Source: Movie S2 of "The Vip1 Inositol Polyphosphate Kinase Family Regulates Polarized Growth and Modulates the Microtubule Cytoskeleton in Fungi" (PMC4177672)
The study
The authors delete or alter genes for Vip1-like proteins, enzymes that make inositol pyrophosphates, in three fungi (Schizosaccharomyces pombe, Aspergillus nidulans, Ustilago maydis), and examine cell growth and microtubules.

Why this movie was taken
It shows living hyphae of the A. nidulans strain SDO2, in which vlpA, the Vip1-like gene, is deleted. The companion movie shows the wild-type strain SSK92. Both express GFP-KipA (green) from the alcA promoter; KipA is a kinesin that localizes at growing microtubule plus-ends, so the signals serve as plus-end markers. In this fungus microtubules are formed from spindle pole bodies and from microtubule-organizing centres at septa; neither is labelled in the frames. Single fluorescence panel, one frame every 2 s for 5 min; printed clock (min:s) at lower left, scale bar 10 µm at lower right.

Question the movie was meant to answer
Where do GFP-KipA signals appear in hyphae lacking vlpA, how often do new ones emerge, and how do they move?

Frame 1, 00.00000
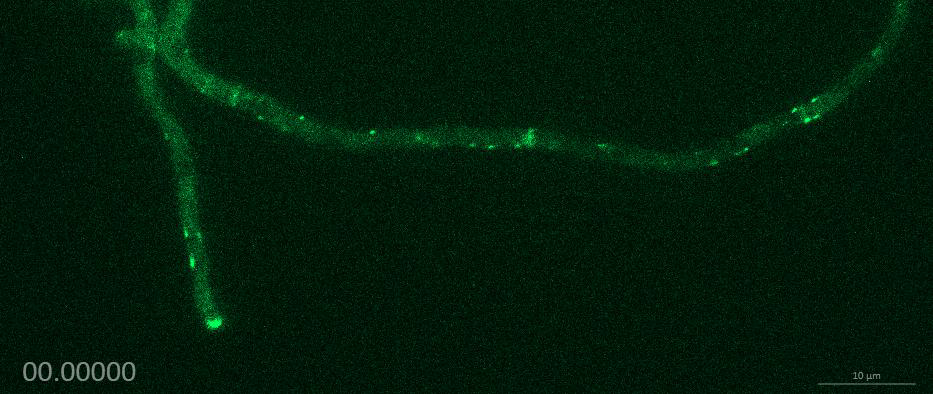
These hyphae are tubular cells that extend at their tips and are divided by cross-walls, the septa. Microtubules running along them carry cargo and polarity factors. Each microtubule grows mainly at its plus end, where the kinesin-7 KipA accumulates; from other work in A. nidulans, KipA helps deliver cell-end markers that keep tip growth straight. New microtubules start at spindle pole bodies on nuclei and at septal organizing centres, so a GFP-KipA spot appearing and moving away can reveal where one began. Here vlpA is deleted, removing the Vip1-like kinase that makes inositol pyrophosphates, and the movie asks whether plus ends still emerge and travel normally without it.

At the start, the mutant clearly still loads KipA onto discrete structures: small spots, probably plus ends, stand out from a diffuse cytoplasmic pool, many lying near the hyphal cortex. The short hypha's apex holds the brightest accumulation, as expected if plus ends converge there. In the long hypha, signal spans the width at one place midway and more faintly near the branching region; these may be septa, though no septal marker confirms it. Farther along, several spots cluster on both sides of the hypha, possibly plus ends leaving a shared origin. A single frame cannot give direction, speed or emergence rate.

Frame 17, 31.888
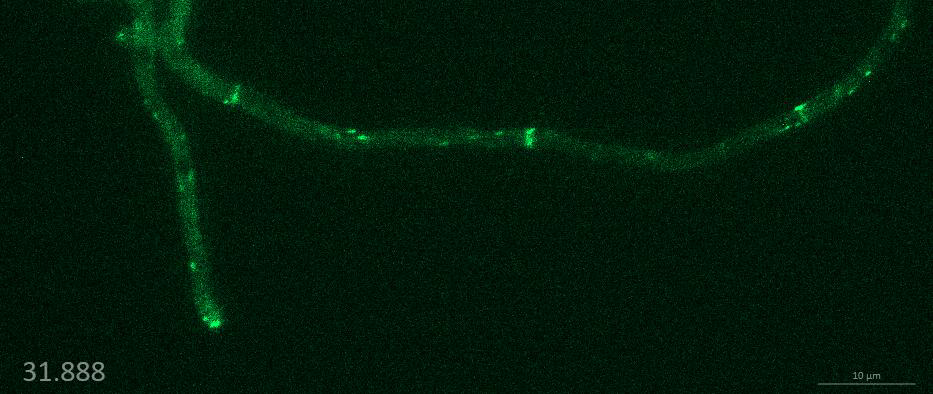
Microtubules in the vlpA mutant are still extending, and their plus ends travel both ways within one compartment. Between the faint transverse signal near the branch and the midway one, one KipA spot moves steadily away from the branch while another approaches it; each covers about 6 µm in 30–32 s, roughly 11–12 µm/min. They nearly meet, implying antiparallel microtubules. That steady pace suits plus-end growth with KipA aboard, though tubulin is unlabelled.

Near the branch, spots approach the transverse signal from both sides, and it brightens by about 22 s, probably because arriving plus ends deliver KipA. It and the midway signal stay fixed, strengthening the septum interpretation, so septa may receive plus ends as well as nucleate microtubules. The cluster farther along now looks like a third band with flanking spots, so "a shared origin" alone may be too simple.

In the short hypha, spots run into the bright apex while others move away from it, showing mixed polarity there too. One KipA focus stays put about 6.5 µm behind the apex, beside a dark oval in the diffuse pool that is probably a nucleus. By 00:10 a plus end is just tipward of that focus, running to the apex at about 11 µm/min, which would fit birth at a spindle pole body. Another end reaches the focus near 00:18, so a stalled end that others pass is also possible.

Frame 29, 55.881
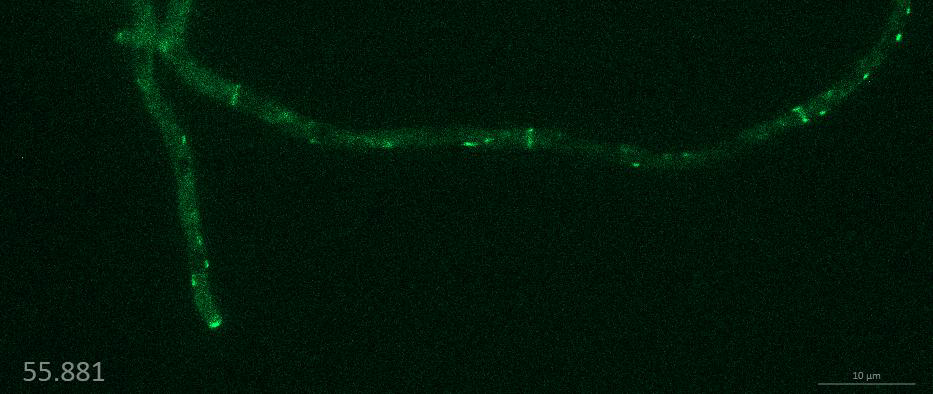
Antiparallel microtubules in the mutant grow past one another: the two KipA spots that nearly met in the branch-side compartment overlap for about 8–12 s, then separate, one on each side, most simply because each plus end kept going. Collision and reversal can't be excluded, since the spots merge.

The next compartment is similar. One spot travels away from the midway transverse signal while others move away from the third band, at roughly 10–12 µm/min, so opposing arrays share this compartment. Septal nucleation would explain that, but spindle pole bodies could too. One faint signal leaves within about 1 µm of the third band near 00:48, but it is too diffuse to call a birth.

KipA at the transverse sites is transient. The branch-side and midway signals fade to thin, fixed bands, probably as plus ends that reached them shrink or shed KipA. The third band also stays put, which supports a septum there.

In the short hypha, spots merge into the apex, whose signal then contracts to a smaller cap. The stationary focus beside the probable nucleus fades by about 00:44; from 00:48 a plus end creeps tipward from the same place, about 1 µm in 8 s, while another moves away from the tip. That is a second hint of an origin, or a resting point, next to a nucleus. The emergence rate is still unclear.

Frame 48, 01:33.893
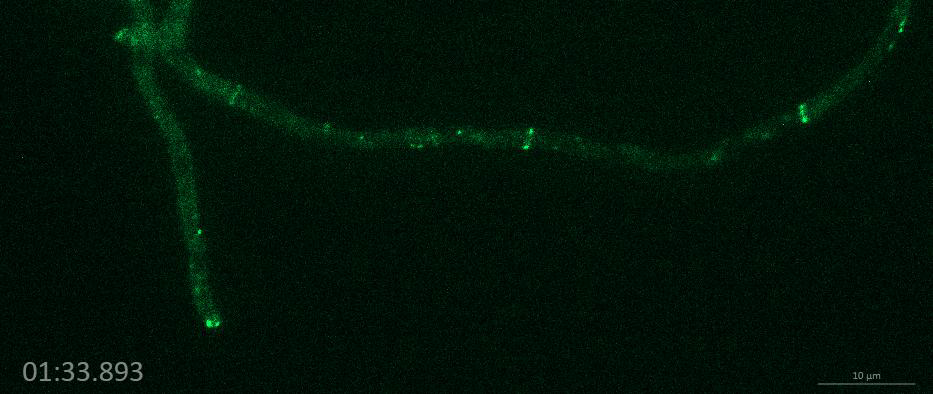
Plus ends in the mutant keep converging on the short hypha's apex, and the brightest slows as it nears it. This KipA spot covers about 2 µm in 12 s, then needs roughly twice as long for the last micron or so before joining the apical signal. Others follow it, and by the end only one distinct spot remains behind an apex holding two adjacent foci. Probably those microtubules reached the cortex and lost their KipA comets. The apex itself shows no measurable extension.

A plus end also pauses at the midway band: it stops about 1.3 µm short for some 14 s (01:14–01:28) before joining, so pausing is not confined to the apex. Meanwhile a spot first distinct within about 2 µm of the same band near 01:12 moves toward the branch at about 10 µm/min, a possible septal birth.

Farther toward the branch, a plus end runs at about 13 µm/min toward the branch-side band, which brightens near 01:28 and dims by 01:34. The spot itself is still about 2 µm away when the band brightens, and then fades from view, so delivery by that end is not shown. The third band gathers its flanking spots and stays bright for over 20 s, so "transient" was too general: repeated arrivals or local retention could sustain it.

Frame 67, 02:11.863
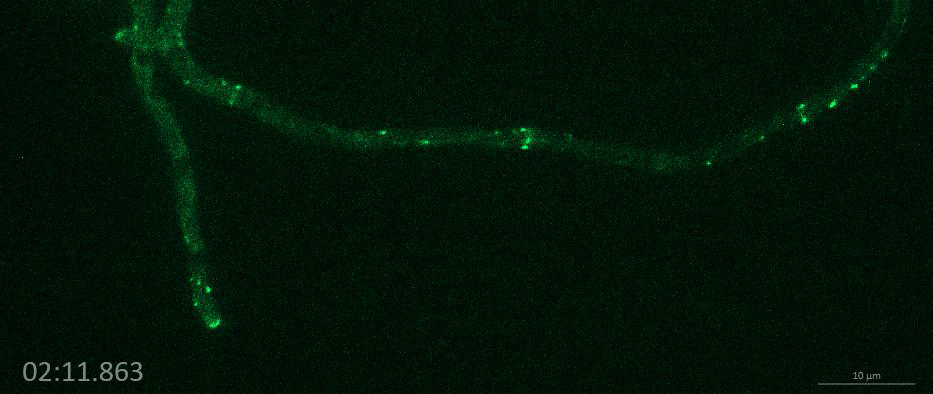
Plus ends in the mutant converge on the septa from both sides, and some now appear to leave them. At the third band, one KipA spot closes in from the midway side at about 10 µm/min, hardly slowing, and merges around 02:00, as the focus on that edge of the hypha brightens.

On the far side of that band, a faint signal first distinct within 1 µm of it at 01:40 runs outward at about 12 µm/min, a candidate septal birth. It meets a bright incoming spot near 02:00, and the pair stall together for about 4 s some 5 µm from the band, so the slowing there accompanies a meeting and not the septum. Spots separate afterwards, but their identities are lost in the overlap. Another bright spot appears abruptly about 2 µm from the band at 02:08 and moves outward.

The branch-side band gives the clearest candidate so far. A plus end from the branch joins it near 01:56, and from 02:04 KipA bulges back out of the middle of the band, separates by 02:08 and heads toward the branch. No end is seen reaching the opposite face just before, which argues against passage through the septal pore, although the arriving end could have turned back.

In the short hypha, one plus end disappears into the apex and another follows at about 9 µm/min, with several more gathering behind, although the apex does not measurably extend.

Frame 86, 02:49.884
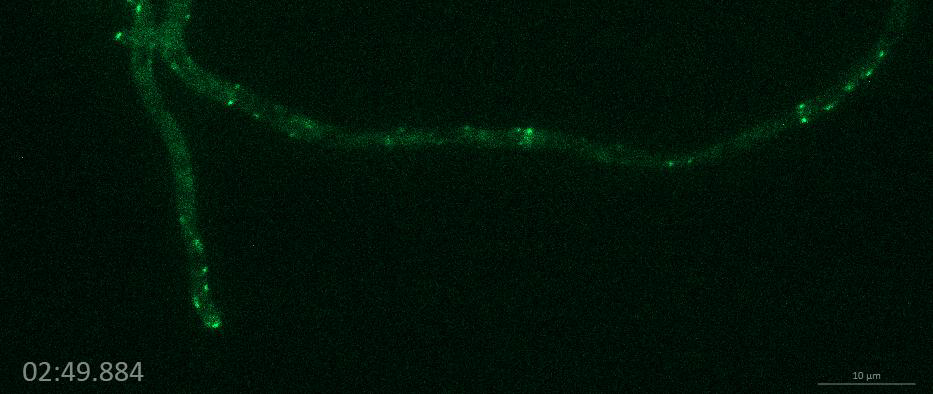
Septa in the mutant keep receiving plus ends, and the branch-side site gives the clearest delivery yet. One KipA spot runs toward it from the branch at about 9 µm/min without slowing and reaches it near 02:44, when signal brightens across the width before shrinking to one edge focus. Another approaches from the opposite side at about 11 µm/min. Meanwhile the end that left this band earlier keeps going, and is about 6 µm away by 02:50 at a steady 8 µm/min, as expected of a growing microtubule. Two more spots move in tandem from near the midway band toward the branch at about 8 µm/min. A spot nearing the third band slows about 3 µm short of it, so pausing near a septum recurs but is not the rule.

Between the midway and third bands, opposing ends close along opposite edges of the hypha at 8–9 µm/min each. Both dim near 02:44 where they pass a dark oval in the diffuse pool, probably a nucleus, yet faint signals remain along both edges. They could have been pushed out of focus around the nucleus, or have lost KipA.

In the short hypha, arrivals come in bursts: the subapical region nearly clears by 02:32, leaving a compact bright apex, then holds several spots by 02:50. One follows the edge tipward at about 11 µm/min. Where these ends began remains unseen, so the emergence rate is still open.

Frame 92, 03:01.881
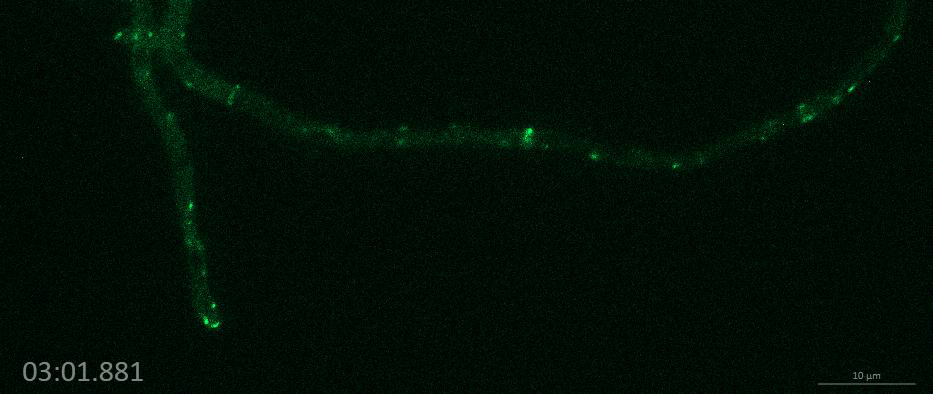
Plus ends in the short hypha of the mutant now pass each other as those in the long hypha did, confirming mixed polarity there. Behind the apex, two KipA spots merge into one bright focus near 02:56 and then separate. The brighter travels away from the tip at roughly 15–17 µm/min, at the fast end of the speeds seen so far, so the overlap may hide more than two microtubules. At the apex, a spot on one edge advances about 1 µm in 4 s, then takes about 8 s for the next micron, probably as its microtubule meets the tip cortex.

In the long hypha, the branchward member of the pair that dimmed beside the probable nucleus brightens again by 02:56, so it had not stopped; its signal was hidden or reduced as it passed.

Beyond the midway band, a new KipA spot appears about 1 µm away at 02:56 and moves off at about 11 µm/min, a candidate septal birth. An end had just joined the other face of that band along the opposite edge, so passage through the pore is not excluded.

The branch-side septum candidate loses its edge focus within about 4 s, leaving a thin band, while a new plus end approaches from the branch at about 10 µm/min. Another joins the third band at nearly 12 µm/min, with two slower ones behind it.

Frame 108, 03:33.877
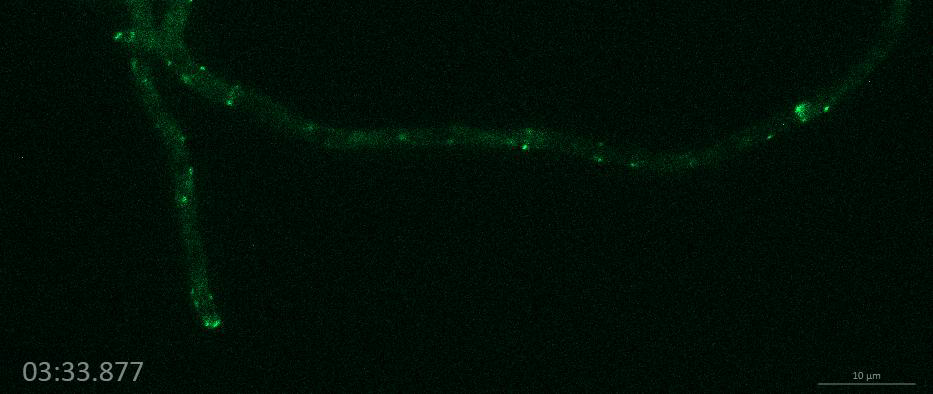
Septa in the mutant appear to send out new microtubules as well as receive them. At the branch-side septum, KipA gathers in the middle of the thin band near 03:04, bulges out by 03:08, is a separate spot more than 1 µm away by 03:12, and travels toward the branch at about 8 µm/min, repeating the earlier departure from this band. A septal birth is the simplest reading. However, the plus end that had been nearing the opposite face would have arrived at about this time, so a microtubule passing through the septal pore could look the same. Meanwhile, another plus end reaches the branch side, joining the band's opposite edge by 03:34.

The end that left the midway band keeps growing, and a second, first distinct about 1.5 µm from the band near 03:06, follows along the opposite edge; both run at 11–12 µm/min, and the first meets an incoming spot near 03:18. A weaker spot moves from the third band toward the midway one after 03:24 at about 10 µm/min. Nucleation at septal organizing centres therefore probably persists without vlpA, although these few candidates do not give a rate.

In the short hypha, one plus end runs toward the branch at about 10 µm/min, then disappears after 03:24. Fresh spots gather behind the apex.

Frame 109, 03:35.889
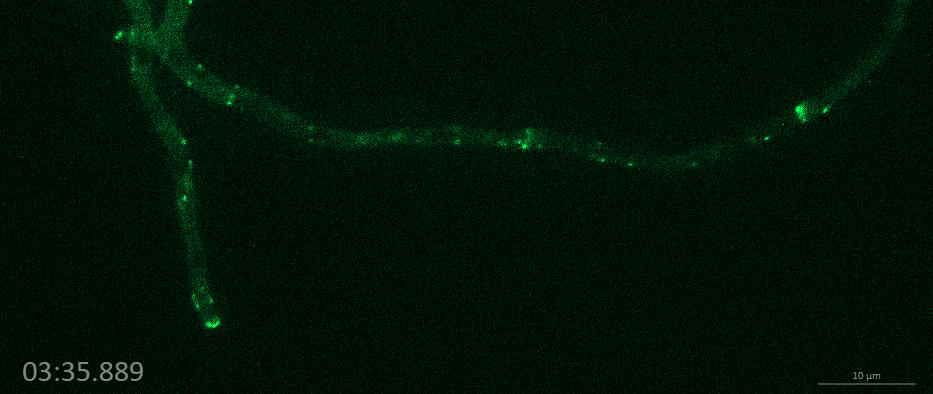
Plus ends in the mutant keep growing in opposing directions on the branch side of the first septum, where two microtubules run along opposite edges of the hypha. In this single 2 s step, one KipA spot moves about 0.3 µm toward the branch, while another sharpens and shifts roughly 0.5 µm toward the septum. These small steps fit the established traffic, but are too short for reliable speeds. At the septum itself, the edge focus becomes a short streak reaching inward along the band, probably because the recent arrival's KipA overlaps with another plus end there.

Opposing ends also close on each other between the midway and third bands. Distinct spots now flank the midway band on both sides, but without a visible departure they cannot be counted as births.

In the short hypha, one plus end brightens while edging tipward, and another shifts toward the branch. The apex keeps its KipA cap without measurable extension.

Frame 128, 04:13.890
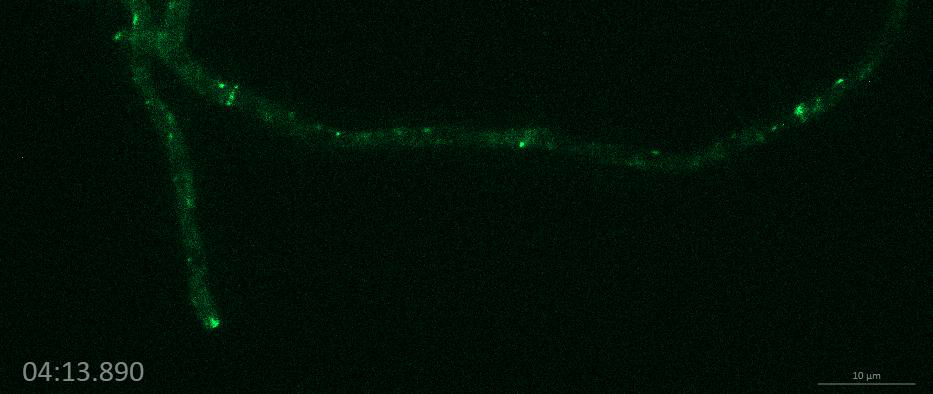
Septa in the mutant keep drawing in plus ends and also release some. At the branch-side septum, the band thins by 03:48 and is bright across the hypha by 04:02, while a KipA spot on the branch side is still about 1 µm away; that spot merges by 04:08. Unseen plus ends, or KipA held at the septum, may contribute. A second plus end closes in at about 9 µm/min. The end that left this septum earlier speeds up to about 11 µm/min and fades near the branching region by about 04:06.

Two more septa give departures. From the third band, a bright spot first distinct about 1 µm away at 03:54 runs outward at about 11 µm/min. Another spot had just come within 2 µm of the same face along a different path, so a new microtubule and an end that turned back are both possible. From the midway band, signal splits off along one edge at 04:04 and moves away at about 10 µm/min, a clearer candidate birth.

Between the midway and third bands, one plus end grows steadily, covering about 5 µm at 9 µm/min. A faster one ahead of it disappears by 04:14.

In the short hypha, the gathered spots join the apical cap by about 03:56, leaving the region behind nearly clear: another burst, still without measurable extension. Another plus end runs toward the branch at about 10 µm/min.

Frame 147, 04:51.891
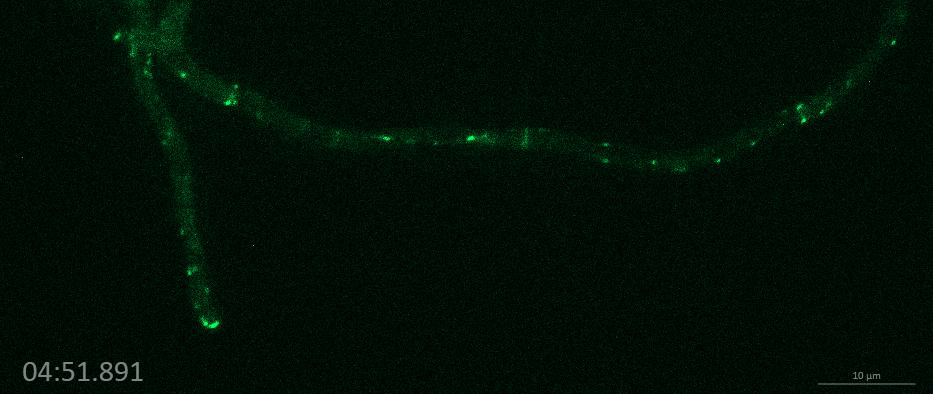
Plus ends in the mutant still travel both ways, and those sharing a direction can run at different speeds. In the short hypha, two KipA spots head for the branch about 2 µm apart; the rear one, at about 11 µm/min, gains on the leader and overlaps it by about 04:36, so these are probably separate microtubules. Behind the apex, the nearly cleared region refills with tipward spots. The apical cap widens into two foci, again without measurable extension.

At the midway septum, a spot nears from the branch side, an edge focus brightens by 04:39, and only a thin band remains by 04:51, repeating delivery and loss. The branch-side septum gains a focus on its opposite edge as another plus end arrives from the midway side at about 10 µm/min. Toward the third band, one plus end grows at about 10 µm/min for 20 s.

The two ends that left the midway and third bands before this interval keep growing at 10–11 µm/min, the latter reaching about 12 µm from its band by 04:50. Such long steady runs are what new microtubules should do, and support reading them as growing plus ends. A faint spot follows outward from the third band after 04:24, but is too weak to count as a birth, so the emergence rate stays unmeasured. Growth and septal delivery clearly persist without vlpA, but whether they are normal needs the wild type.

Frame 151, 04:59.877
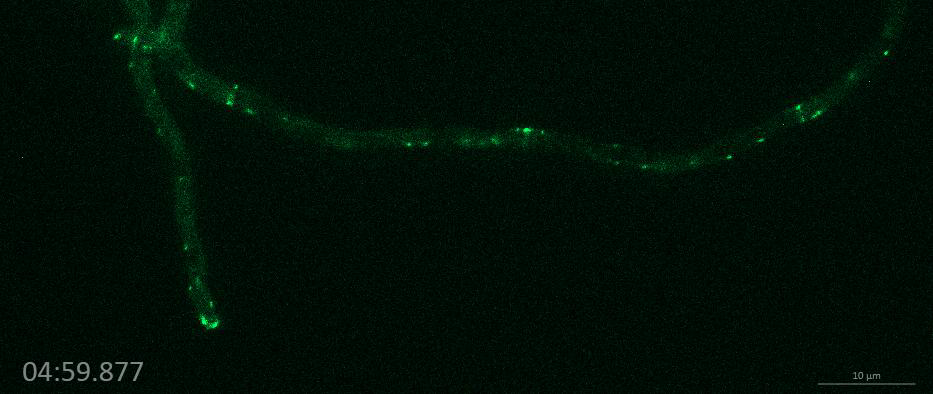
Plus ends in the vlpA mutant keep growing to the end of the movie, with no sign that supply is running down. In the short hypha, three KipA spots run tipward at about 11–13 µm/min behind a two-focus apex that still does not measurably extend. Spots close on the branch-side septum from both sides at 9–10 µm/min, while two others travel away from the midway septum at a similar pace.

Near the midway septum, on its branch side, one spot covers about 1.6 µm in 4 s, then almost stops. That burst exceeds the usual growth rate here, so microtubule sliding, cargo-like transport or cytoplasmic flow may add to growth. The septum also gains a bright edge focus. Its precursor appears abruptly about 1 µm away by 04:57, perhaps from another focal plane, so this is probably another arrival.

GFP-KipA thus marks moving plus ends, apex and septa without vlpA. Several ends have been followed away from all three septa, but crowding, focus and possible passage through pores make their number a weak guide to the emergence rate, and calling any of this altered needs the wild-type movie.

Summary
Hyphae lacking vlpA maintain a dynamic microtubule array, with GFP-KipA riding plus ends that travel in both directions. From the start, KipA forms discrete spots, an apical cap and transverse bands. Three bands stay fixed throughout, so they are probably septa. Opposing plus ends approach, overlap and separate by 00:56, which most simply means antiparallel microtubules growing past each other. Septa gain KipA as plus ends arrive, for example near 02:00 and 02:44, then often thin again, although the third band stays bright longer. Plus ends also leave the septa: from the third band at 01:40 and 03:54, the branch-side band at 02:04 and 03:04–03:12, and the midway band near 01:12, 02:56, 03:06 and 04:04. In the short hypha, two ends set off from beside a probable nucleus in the first 50 s. Tipward ends reach its apex in waves, leaving the region behind nearly clear around 00:44, 01:36, 02:32 and 03:58. Traffic continues to 05:00, but the apex does not measurably extend.

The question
Where: KipA marks spots along the hyphae, often near the cortex, together with the apex and probable septa (00:00, 01:34, 03:02, 05:00). Movement: spots run both ways, mostly at 8–13 µm/min with a median near 10, usually steadily, sometimes pausing or disappearing. How often new ones emerge: only partly answered. About eight to ten departures, first distinct within about 2 µm of a band, can be followed for several micrometres in 5 min at three septa. Crowding, focus and weak signal can hide births, while passage through a septal pore or an end turning back could mimic one, for example at 03:04, so this is not a rate. The wild-type companion also shows bands, arrivals, departures and two-way traffic. Spots followed there ran somewhat faster, median near 13 µm/min (19 tracks against 31 here), which hints at slower growth without vlpA, but this rests on selected tracks in one field per strain. The wild-type signal is too diffuse for a fair comparison of emergence.

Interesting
First, some plus ends pause before a septum or the apex: one stopped 1.3 µm from the midway band for about 14 s, another slowed 3 µm from the third band. Most others arrived at full speed. Cortical contact, crowding with another end or local regulators could pause polymerization. I am sure of these pauses but not of their cause; KipA with labelled tubulin and a cortical marker in both strains would test it.

Second, septa brighten when plus ends arrive, yet the branch-side band brightened near 01:28 and at 04:02 while the visible spot was still 1–2 µm away. Septa may hold KipA themselves, or receive ends out of focus. Confidence is moderate; a septal marker, photobleaching of the bands and fast z-stacks would separate these.

Third, the focus beside the probable nucleus stayed put for about 40 s while ends ran from it toward the apex. It may be a spindle pole body nucleating microtubules, or a stalled end. Confidence is low, as is any rhythm in the waves reaching the apex, whose spacing is irregular (about 50–85 s). A spindle pole body marker with KipA would test the first, and longer movies of several tips the second.

